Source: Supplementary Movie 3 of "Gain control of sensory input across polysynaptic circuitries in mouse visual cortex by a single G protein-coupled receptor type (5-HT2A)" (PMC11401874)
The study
The authors use a light-activated receptor, mouse melanopsin carrying the 5-HT2A C-terminus (mOpn4L-mCherry-5-HT2A), to drive the Gq pathway in chosen cortical cell types, and study what this does to neuronal activity.

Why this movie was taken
It is part of the test of the tool in brain slices. A 250 µm coronal slice with primary visual cortex (V1), from a NEX-Cre mouse, expresses the tool and the calcium sensor GCaMP (green, brighter when calcium rises) in pyramidal neurons. The tool's mCherry is not shown. The slice was treated with TTX and CNQX, which block spiking and fast excitatory transmission, and with 9-cis retinal. Other movies show no drug or the PLC blocker U73122. Two-photon imaging at 965 nm, 16× objective, 1.6× zoom; the paper describes 3 min of blue light activation but does not detail its delivery in the slice. Single panel, printed clock (taken as seconds) 0 to 180.31, about 0.73 s per frame. No scale bar.

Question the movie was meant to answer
With TTX and CNQX present, does GCaMP fluorescence change during the recording, and if so when and in which cells?

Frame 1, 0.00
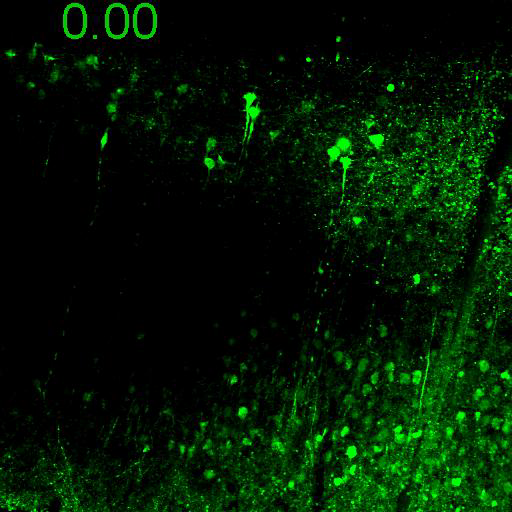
The system is a set of pyramidal neurons in a living slice of mouse visual cortex, expressing GCaMP and a light-activated receptor, melanopsin carrying the 5-HT2A tail. Normally these cells drive one another through glutamate synapses and spikes, while serotonin acting on 5-HT2A receptors adjusts their excitability through Gq. From other work, Gq activates PLC, which makes IP3 to release calcium from the endoplasmic reticulum and DAG to act on PKC and some channels. Here light replaces serotonin, with 9-cis retinal supplied as chromophore. TTX and CNQX remove spiking and AMPA/kainate transmission, so a calcium rise would probably begin within the expressing cells rather than spread through the network. It need not come only from stores, since calcium channels and NMDA receptors are not directly blocked.

At time zero, labelled somata lie in a sparse and a dense band. Thin, partly beaded processes, probably apical dendrites, leave sparse-band somata and cross a dim zone toward the dense band, so the sparse band is probably the deeper one. Fine neuropil is brightest on one side. A few sparse-band somata are already very bright while neighbours are faint. One frame cannot separate resting calcium from GCaMP expression, focal depth or slicing damage, so this is an uneven baseline, not evidence of activation. Receptor expression in each cell is also unseen.

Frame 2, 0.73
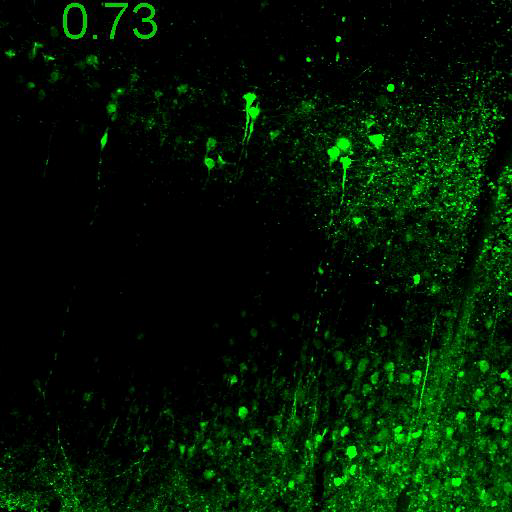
Nearly all labelled pyramidal somata hold their resting calcium over this first 0.73 s. The same cells in both bands stay bright or faint as before, and the apical-type dendrites keep their pattern. One exception may be a small soma above the spindle-shaped cell's column, which loses about a quarter of its signal; one interval cannot separate falling calcium from noise. The neuropil also dims by about 4% and the dense band by about 2%. A dip that broad is more likely early bleaching of GCaMP than a calcium response, though falling resting calcium would look the same. No cell shows a convincing rise.

Quiet is expected with spiking blocked, though one interval is too short to show that the drugs cause it. Nor does it test the receptor: the onset of blue light is unknown, and Gq signalling through PLC and IP3 usually takes from a fraction of a second to several seconds to raise calcium. The faint somata will be the better reporters, since the brightest ones look close to display saturation and could hide a further rise.

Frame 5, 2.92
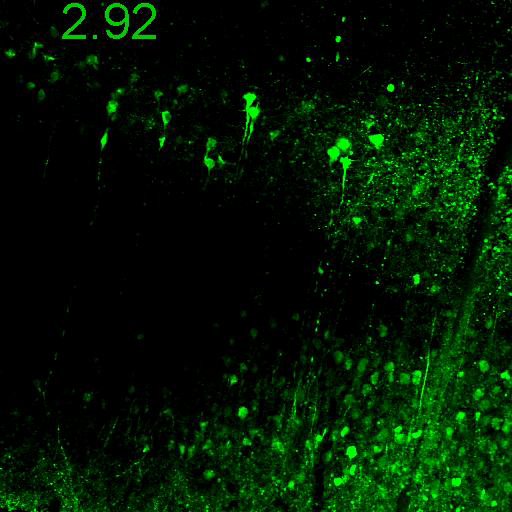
Several neurons in the sparse band raise their calcium almost together. The sharpest rise is in two neighbouring profiles between the spindle-shaped cell and the bright close pair: both were barely visible until 2.19, then increased about four- to fivefold in one frame. The larger is a tapering soma with a dimmer centre, as expected when GCaMP stays out of the nucleus; the smaller, just below it, may be a second cell or part of the same neuron. In the same moments the soma just above the spindle-shaped cell doubles its GCaMP signal, a soma above the tapering cell gains about a third, and one at the band's far end also doubles from a faint start.

The spindle-shaped cell, the lower cell of the close pair and the long-dendrite pair hold steady, which argues against a focus shift. With TTX and CNQX present, sodium spikes and AMPA-driven spread are unlikely causes. A cluster of cells starting within about 1.5 s suggests a shared trigger, such as receptor activation if light was already on, followed by IP3-driven release. Calcium entry through voltage-gated channels or NMDA receptors could be as abrupt. Since the light's onset is unknown, I cannot yet tie this to the receptor. The dense band shows no rise.

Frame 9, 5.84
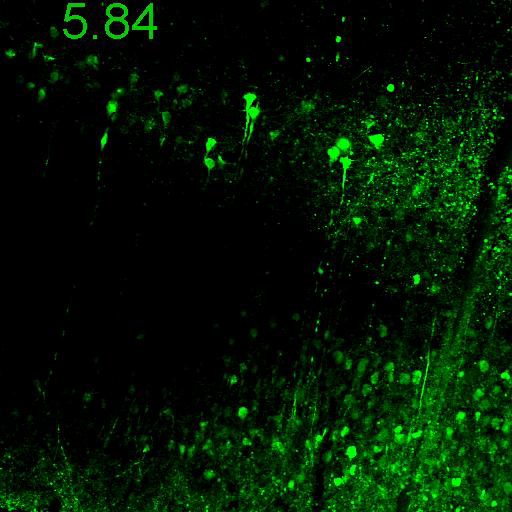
The calcium rise spreads to more of the sparse band while the first two profiles already clear theirs. The tapering soma peaks at 3.65 and loses about half its rise by 5.84; the smaller profile below it peaks at 2.92 and falls sooner. Pumps into the ER and out across the membrane probably do the clearing, with the indicator's own unbinding adding to the apparent decay.

Meanwhile the upper soma of the close pair beside the two long-dendrite cells doubles its GCaMP signal between 2.92 and 4.38 and remains high, its dimmer centre now filled in. A nearly invisible soma between the tapering cell and the long-dendrite pair brightens about fourfold, though it stays faint, and the far-end soma continues upward. The somata above the spindle-shaped cell and above the tapering cell stay raised. The lower cell of the close pair does not change.

At least seven profiles have now responded within about 3 s, in one band, each with its own rise and decay. That is neither a single network burst nor unrelated single events: a common trigger acting through each cell's own stores or channels would fit, and Gq activation is one candidate. The dense band does not join in; it dims slowly, probably by bleaching.

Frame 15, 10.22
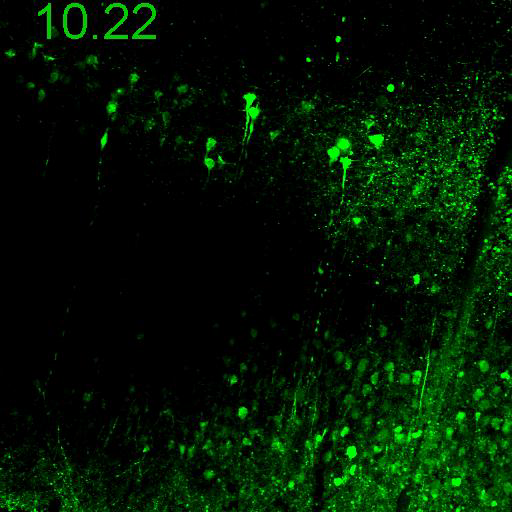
The early cluster of responses is subsiding as one more cell joins it. The upper soma of the close pair fades by about a quarter over these 4.4 s, and its dimmer, nucleus-like centre shows again. The tapering soma, the profile below it, the soma above the tapering cell, the soma above the spindle-shaped cell and the far-end soma all dim together, at different rates. The lower cell of the close pair is unchanged, so this is not a focus shift.

Meanwhile a small soma above the spindle-shaped cell's column starts to rise at about 6.6, more than doubles its GCaMP signal by 8.8 and holds most of it to 10.22. It is the last clear starter of the group, roughly 4 s after the first, and none of its immediate neighbours rises with it.

Decays lasting seconds probably reflect slow calcium removal or continued release or entry, as well as indicator unbinding, and do not by themselves identify IP3-sensitive stores. Different delays from cell to cell would fit Gq signalling, which must build up IP3 to a threshold, but spontaneous activity or staggered depolarisation would fit too. The dense band still shows no rise, and the light's onset is unknown.

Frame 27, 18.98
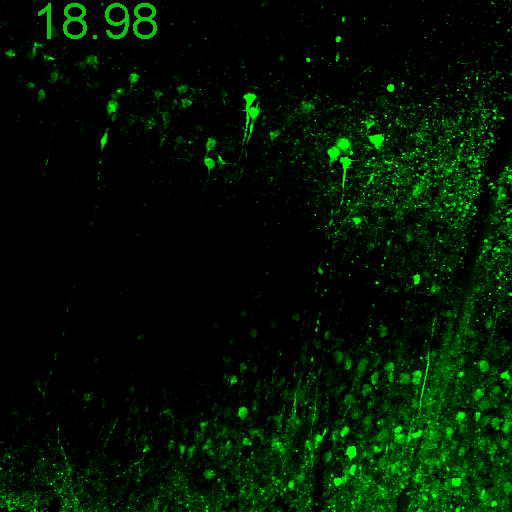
One neuron loads calcium again while most of the early responders continue to clear theirs. The faint soma between the tapering cell and the long-dendrite pair, which rose weakly at about 4 to 6 s, doubles its GCaMP signal between 17.5 and 18.98, with a dimmer, nucleus-like centre. The soma just above it barely changes, so calcium is rising within this cell rather than passing between neighbours.

The soma above the spindle-shaped cell stops fading at about 12 s and starts to climb again, and the far-end soma turns upward from about 17.5. The tapering soma and the upper soma of the close pair continue down. The small soma above the spindle-shaped cell's column stays raised, so its signal has lasted some 11 s. That suggests continued release or entry, or slow removal, rather than one brief pulse.

A second rise in cells that responded once fits repeated store release, perhaps IP3-driven, but calcium-channel entry could recur too. The dense band shows no rise and keeps dimming slightly, so nearly 19 s in, the responses remain confined to a group in the sparse band.

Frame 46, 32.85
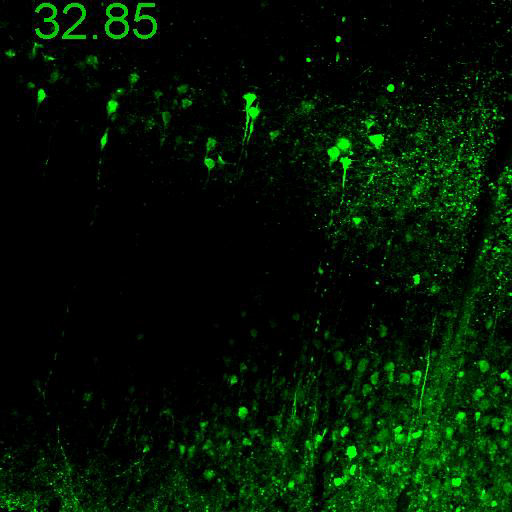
Neurons that answered in the first seconds now load calcium again, slowly and to higher levels. The far-end soma climbs steadily from about 17.5, passes half of its rise near 24 and is still increasing at 32.85, about eight times its starting signal, with a short process now visible beneath it. The soma just above the spindle-shaped cell reaches a second plateau by about 28, higher than its first peak. The faint soma beyond the tapering cell peaks at about 23 to 27 and begins to fall. From about 29 the tapering soma, first active at 2.92, also starts to rise again, while the profile below it stays dim; that difference suggests two separate cells. The spindle-shaped and long-dendrite cells stay steady, so this is not a focus shift.

Ramps of 10 s or more suggest sustained release or entry, or slow clearance. In striatal neurons, spontaneous IP3-dependent calcium events in TTX have a median duration of about 14 s (PMC3893197), so the time scale fits stores but does not require the light-activated receptor. The small soma above the column and the upper soma of the close pair fade. The dense band shows no coherent rise, so the responses remain sparse.

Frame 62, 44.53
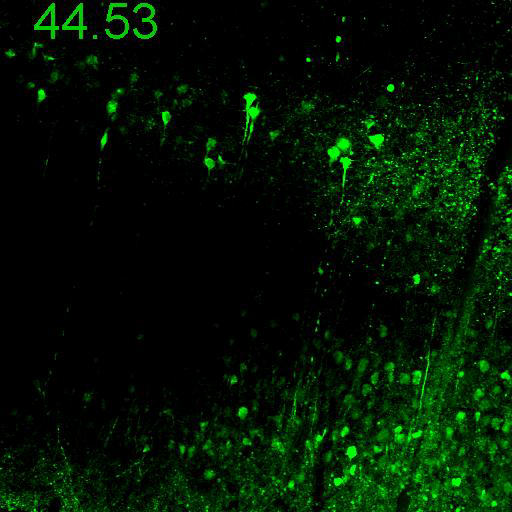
The tapering soma now becomes the most active cell while several others clear their calcium. This is the neuron that lit at 2.92, and it behaves differently the second time: GCaMP builds up over some 12 s, passing half of its rise at about 36 and more than doubling between 32.85 and 44.53, whereas the first rise took one frame. The profile below it does not take part, so the two are probably separate cells. A slow second ramp could reflect repeated or sustained store release, perhaps IP3-driven, though slow entry through calcium channels fits too.

Meanwhile the soma just above the spindle-shaped cell fades and its dimmer, nucleus-like centre returns. The small soma above that column falls close to its starting level, and the cell that lit near 18 s loses most of its signal. The far-end soma peaks at about 34 and then weakens slightly. Because one cell rises as others fall, neither bleaching nor a focus shift explains the pattern. Bleaching may still account for the smooth dimming of the dense band, about 15% since the start and now levelling off. That band shows no rise, so activity remains confined to a few sparse-band cells, with no population-wide Gq response evident.

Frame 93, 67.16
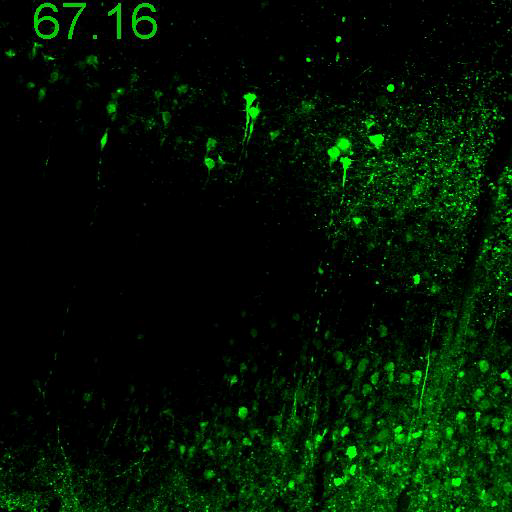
The neurons that had loaded calcium now clear it, and no new cell visibly takes their place. The far-end soma declines gradually, passing half of its rise at about 56. The tapering soma peaks at about 47, stays strong to 55.48, falls by half at about 63.5 and is still above its resting level at 67.16, with a darker, nucleus-like centre showing. The soma above the spindle-shaped cell nearly halves its signal and is back at its starting level by about 57, and the faint soma beyond the tapering cell reaches background by about 60.

The two strongest cells stayed above half of their rise for roughly 27 to 32 s, far longer than GCaMP unbinding alone would give, so calcium release or entry was probably sustained or repeated. Its end could reflect emptied stores, inactivated IP3 receptors or closing calcium channels, with pumps and exchangers removing the remainder.

The steady spindle-shaped and long-dendrite cells argue against bleaching or a focus shift. The dense band has stopped dimming and stays level, so over these 22 s activity subsides without any visible population-wide Gq response.

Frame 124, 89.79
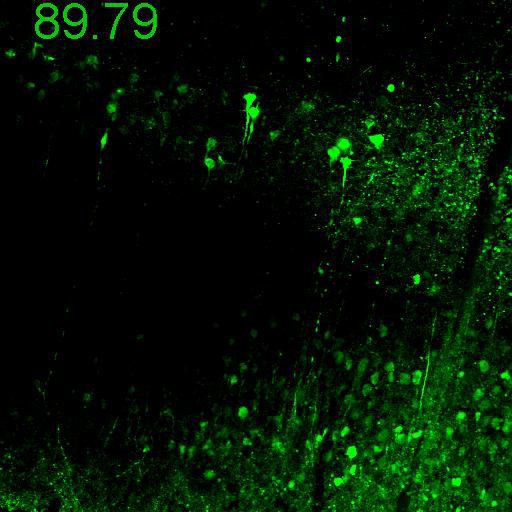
The active neurons finish returning to low calcium, and no new cell clearly fires. The tapering soma and its process, already dim at 67.16, lose half of their remaining signal and barely stand out at 89.79, and the far-end soma sinks nearly to its starting level. Both cells of the close pair stay level.

Pumps and exchangers are probably clearing the last of the load, after release or entry has stopped. The neuropil and dense band keep their brightness over this interval, which argues against bleaching or a focus shift as the cause of the fading.

If blue light was on throughout, the quiet could mean that Gq signalling desensitised or stores emptied, but an end to sporadic spontaneous events fits equally well. Halfway through the recording, only about ten sparse-band cells have responded, after a clustered start within the first 9 s. The brightest somata remain near saturation, so changes there could be hidden.

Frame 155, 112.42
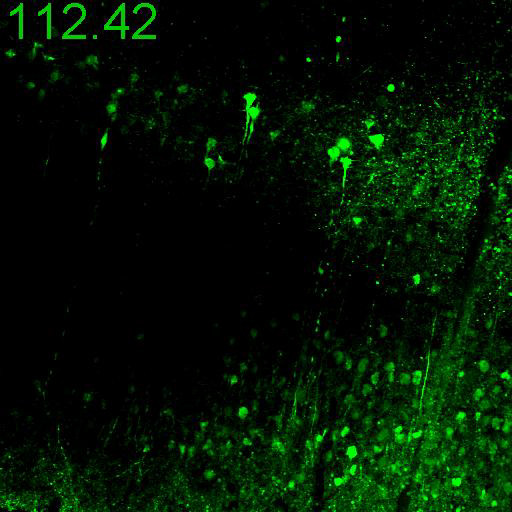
The quiet is broken once, briefly, by a small shared event. At 94.17 the small soma above the spindle-shaped cell's column doubles its GCaMP signal within one frame, and a thin process below it lights up. In the same frame the tapering soma and the soma just above it brighten by a third to a half, then fall back within about 1 to 2 s. The small soma clears over several seconds, rises again alone at 98.5 and settles by about 110. Three neighbours changing in one frame point to a common trigger, weaker than the one near 2.92. With spikes and AMPA-driven input blocked, a local depolarisation or glutamate acting on NMDA receptors could supply it; store release would need some signal to align the cells.

The dense band, the neuropil and the other sparse-band cells hold steady, so there is no sign of a slowly building population response or of calcium overload in failing cells.

The general quiet does not rule out Gq signalling. In layer 5 pyramidal neurons, 5-HT2A receptors also raise excitability partly by closing KV7 potassium channels (PMC5778113). With spikes blocked, such a change could produce little somatic calcium.

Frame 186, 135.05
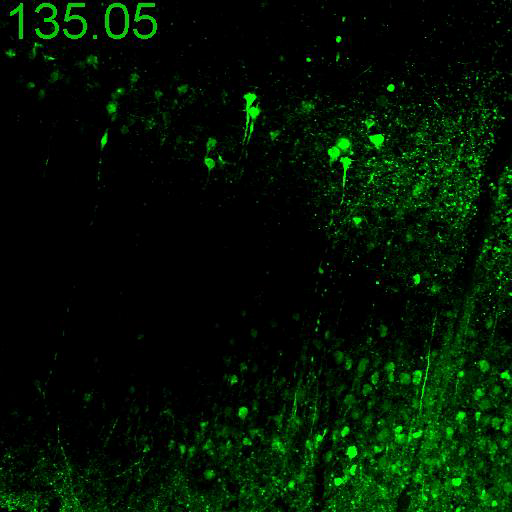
Most pyramidal neurons remain near resting calcium for another 22 s, but a few sparse-band cells stir singly. A faint soma just beside the spindle-shaped cell climbs slowly from about 117 s and has almost doubled by 135.05; a steady climb of that kind is unlikely to be noise. The small soma above the same column, active in the first seconds and again near 94 s, rises in small irregular steps to about 130 s. A faint soma on the far side of the long-dendrite pair jumps at about 128.5 and decays over the next few seconds. These rises start at different times and speeds, so they look independent. The tapering soma and the close pair stay at rest.

The dense band, the apical-type dendrites and most of the neuropil keep their brightness, so a delayed network-wide or store-driven wave has not appeared. Low activity now could mean a brief early Gq response that has since desensitised, or spontaneous events that happened to cluster early. It cannot be put down to TTX and CNQX alone, because the early events occurred with the same drugs present.

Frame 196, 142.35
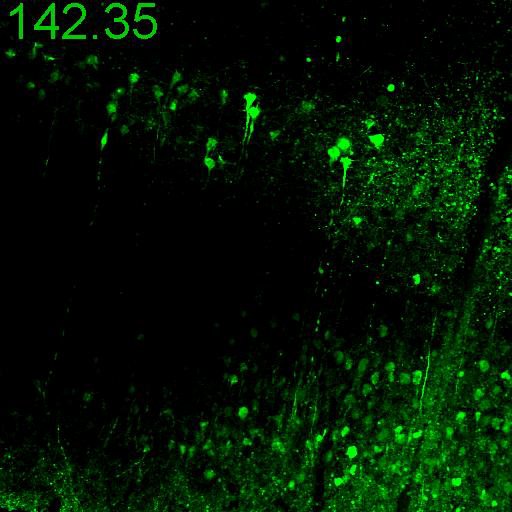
A local group of pyramidal neurons raises calcium together, the widest synchronous event so far. They lie in the sparse band between the spindle-shaped cell's column and the long-dendrite pair. At 140.89 they are still at rest; at 141.62 five somata have begun to brighten, and by 142.35 these peak at about two to seven times their earlier signal. Weaker rises appear in two cells above the tapering soma and in the upper cell of the close pair. Thin, probably dendritic processes are already near their maximum at 141.62, ahead of most somata. That fits entry through dendritic calcium channels or NMDA receptors, although thin processes also report calcium faster. The spindle-shaped cell, the long-dendrite pair and the dense band hold steady, which argues against a focus shift or a slice-wide light artefact. The soma beside the spindle-shaped cell was already climbing and just continues.

Such tight local timing points to a common trigger rather than independent store release. Spike-driven AMPA transmission should be blocked, but in cortical slices in TTX, astrocytic glutamate acting on NMDA receptors can synchronise groups of neurons (PMC5637115); a local depolarisation or incomplete drug block could too. Gq signalling may contribute, but would not by itself explain this late, confined synchrony.

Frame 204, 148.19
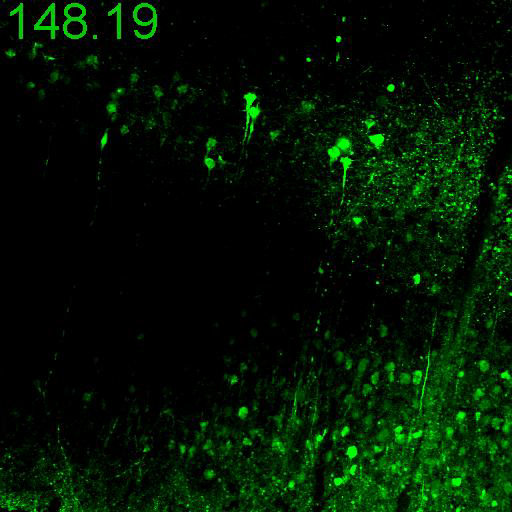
The shared event reaches a few more cells, then most of the group clears its calcium. At 143.08, one frame after the peak, two somata toward the band's far end and thin processes near them brighten briefly, and the upper soma of the close pair reaches a small maximum. Recruitment of cells on the outside after those in the middle suggests outward spread within about a second. The processes fade first. The main somata lose half of their rise in about 0.7 to 2.2 s, and the brightest keeps about a third at 145.27 before nearing rest at 148.19.

Two neighbours behave differently: a faint cell above the tapering soma holds its rise, and the soma beside the spindle-shaped cell continues its slow climb, so it is not part of the event. The spindle-shaped cell and dense band hold steady.

The fast cells clear most of their load in about 1.5 to 5 s. In other slices, calcium evoked by depolarising current decays in about 3 s and astrocyte-driven NMDA-receptor events in about 9 s (PMC5637115), so a short depolarisation opening calcium channels fits somewhat better, though indicators differ. The earlier plateaus of around 30 s probably involve a different process, prolonged release or entry within single cells.

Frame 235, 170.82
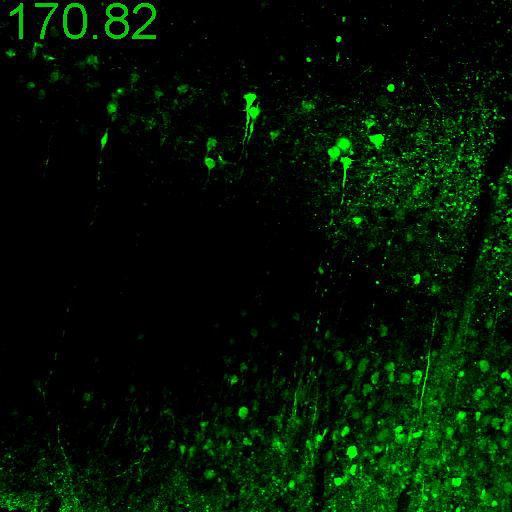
The sparse-band neurons finish clearing the calcium left from the shared event, and no new cell fires abruptly. The soma beside the spindle-shaped cell peaks at about 150, some 8 s after the event, then falls back to its resting level by 170.82. Its slow climb and slow fall, over about 50 s in all, mark it as a long single-cell event that only overlapped the synchronous one. Two cells above the tapering soma, one faint, keep a raised signal for many seconds and lose most of it by 170.82, probably through slow extrusion or weak continuing release or entry. The small soma above the spindle-shaped cell's column drops below its level just before the event, then partly recovers. The tapering soma and its process stay at rest.

The shared event does not repeat within these 22 s, so nothing here points to rhythmic drive. In the dense band, somata, apical-type dendrites and neuropil mostly keep their brightness, which argues against bleaching or focus drift as the cause of the fading. One small profile there brightens steadily by about a third, too slowly and too alone to count as a band-wide response. Low receptor expression, uneven light, weak coupling to stores or GCaMP saturation could each explain that silence.

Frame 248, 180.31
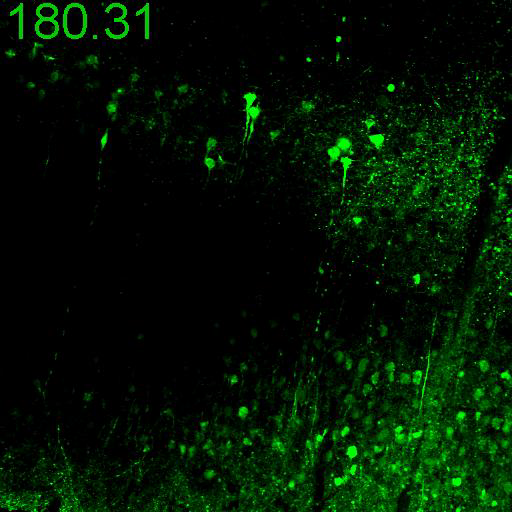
The pyramidal neurons end the recording near resting calcium, with no new abrupt transient over these last 9.5 s. The small soma above the spindle-shaped cell's column drifts up slightly, the small profile in the dense band stays raised, and a patch at the outer border of that band brightens slowly. The close pair, the tapering soma and the neuropil do not change.

GCaMP therefore does change with TTX and CNQX present, but clearly only in a minority of sparse-band neurons: a cluster of about ten that began rising between about 2 and 9 s, several of which rose again and held calcium for around 30 s, a weak shared flash at 94 s, a few slow single-cell events, and one wider synchronous event near 142 s. Intracellular release, probably IP3-driven if the receptor was active, could supply the long plateaus, while the synchronous events suggest a common trigger. This movie alone cannot separate Gq activation from spontaneous activity; the U73122 movies would test PLC's part.

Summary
Light on the melanopsin–5-HT2A receptor should engage Gq and PLC, so that IP3 releases stored calcium while DAG and altered channels change excitability. TTX and CNQX remove spikes and AMPA/kainate input, so calcium rises should begin mostly within single neurons. In this slice, most pyramidal neurons showed no rise. In the sparsely labelled band, about ten cells started within the first 9 s: the tapering soma, the profile below it and the soma above the spindle-shaped cell together at 2.92 s, the upper cell of the close pair by 4.4 s, a small soma by 8 s. Several then rose again more slowly, the far-end soma peaking at about 34 s and the tapering soma at about 47 s; both stayed above half of their rise for about 27 to 32 s and cleared by about 60 to 90 s, probably through pumps and exchangers. Three neighbours flashed together at 94 s. At 141.6 to 142.4 s five somata rose together, with weaker partners, and most cleared within about 5 s. The recording ended near baseline.

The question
Yes, GCaMP fluorescence changes with TTX and CNQX present, but clearly only in a minority of sparse-band neurons. The first rises cluster between about 2 and 9 s, slow second rises run from about 12 to 47 s, and synchronous events come at 94 s (weak) and 142 s. The raised somata at 5.84 s, the far-end soma at 32.85 s and the tapering soma at 44.53 s contrast with 0.00 s; by 180.31 s these cells are back near baseline. The dense band shows no coherent rise; it dims by about 15% in the first 45 s, probably by bleaching, and saturation could hide changes in its brightest cells. The movie answers when and where clearly, but the cause only partly: light onset, receptor expression and a dark control are not shown. In the companion no-drug movies many cells also first rise within 15 s. With U73122 alone the rises are more spread out in time, and with U73122, TTX and CNQX together almost none appear. This fits a PLC-dependent early response, but single slices with different labelling cannot prove it.

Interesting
1. The same neuron can respond in two ways. The tapering soma rises within one frame at 2.92 s, then ramps over some 12 s to a long plateau. A short depolarisation or synchronised release could start the first, and sustained IP3-driven release the second; striatal neurons show IP3-dependent events with a median of about 14 s in TTX (PMC3893197). I am sure the time courses differ, but unsure of the mechanisms. Store depletion with thapsigargin or CPA, IP3-receptor block, and calcium-channel block could separate them.

2. Neighbours rise together despite blocked spikes and AMPA transmission, with thin processes leading and outer cells following within a second at 142 s. Astrocytic glutamate on NMDA receptors synchronises neurons in other slices in TTX (PMC5637115); gap junctions or incomplete block are possible too. The synchrony is clear, the trigger unknown. NMDA-receptor antagonists, gap-junction blockers, astrocyte calcium imaging and patch recording would test these.

3. Rises start within 3 s of recording and cluster in the first 9 s, in one band only. The imaging laser might itself activate the receptor, followed by desensitisation, and expression or chromophore access might differ between bands. This is a weak inference from few cells. Varying laser power and delaying blue light, in receptor-negative and no-retinal slices too, with mCherry mapped cell by cell, would test it.

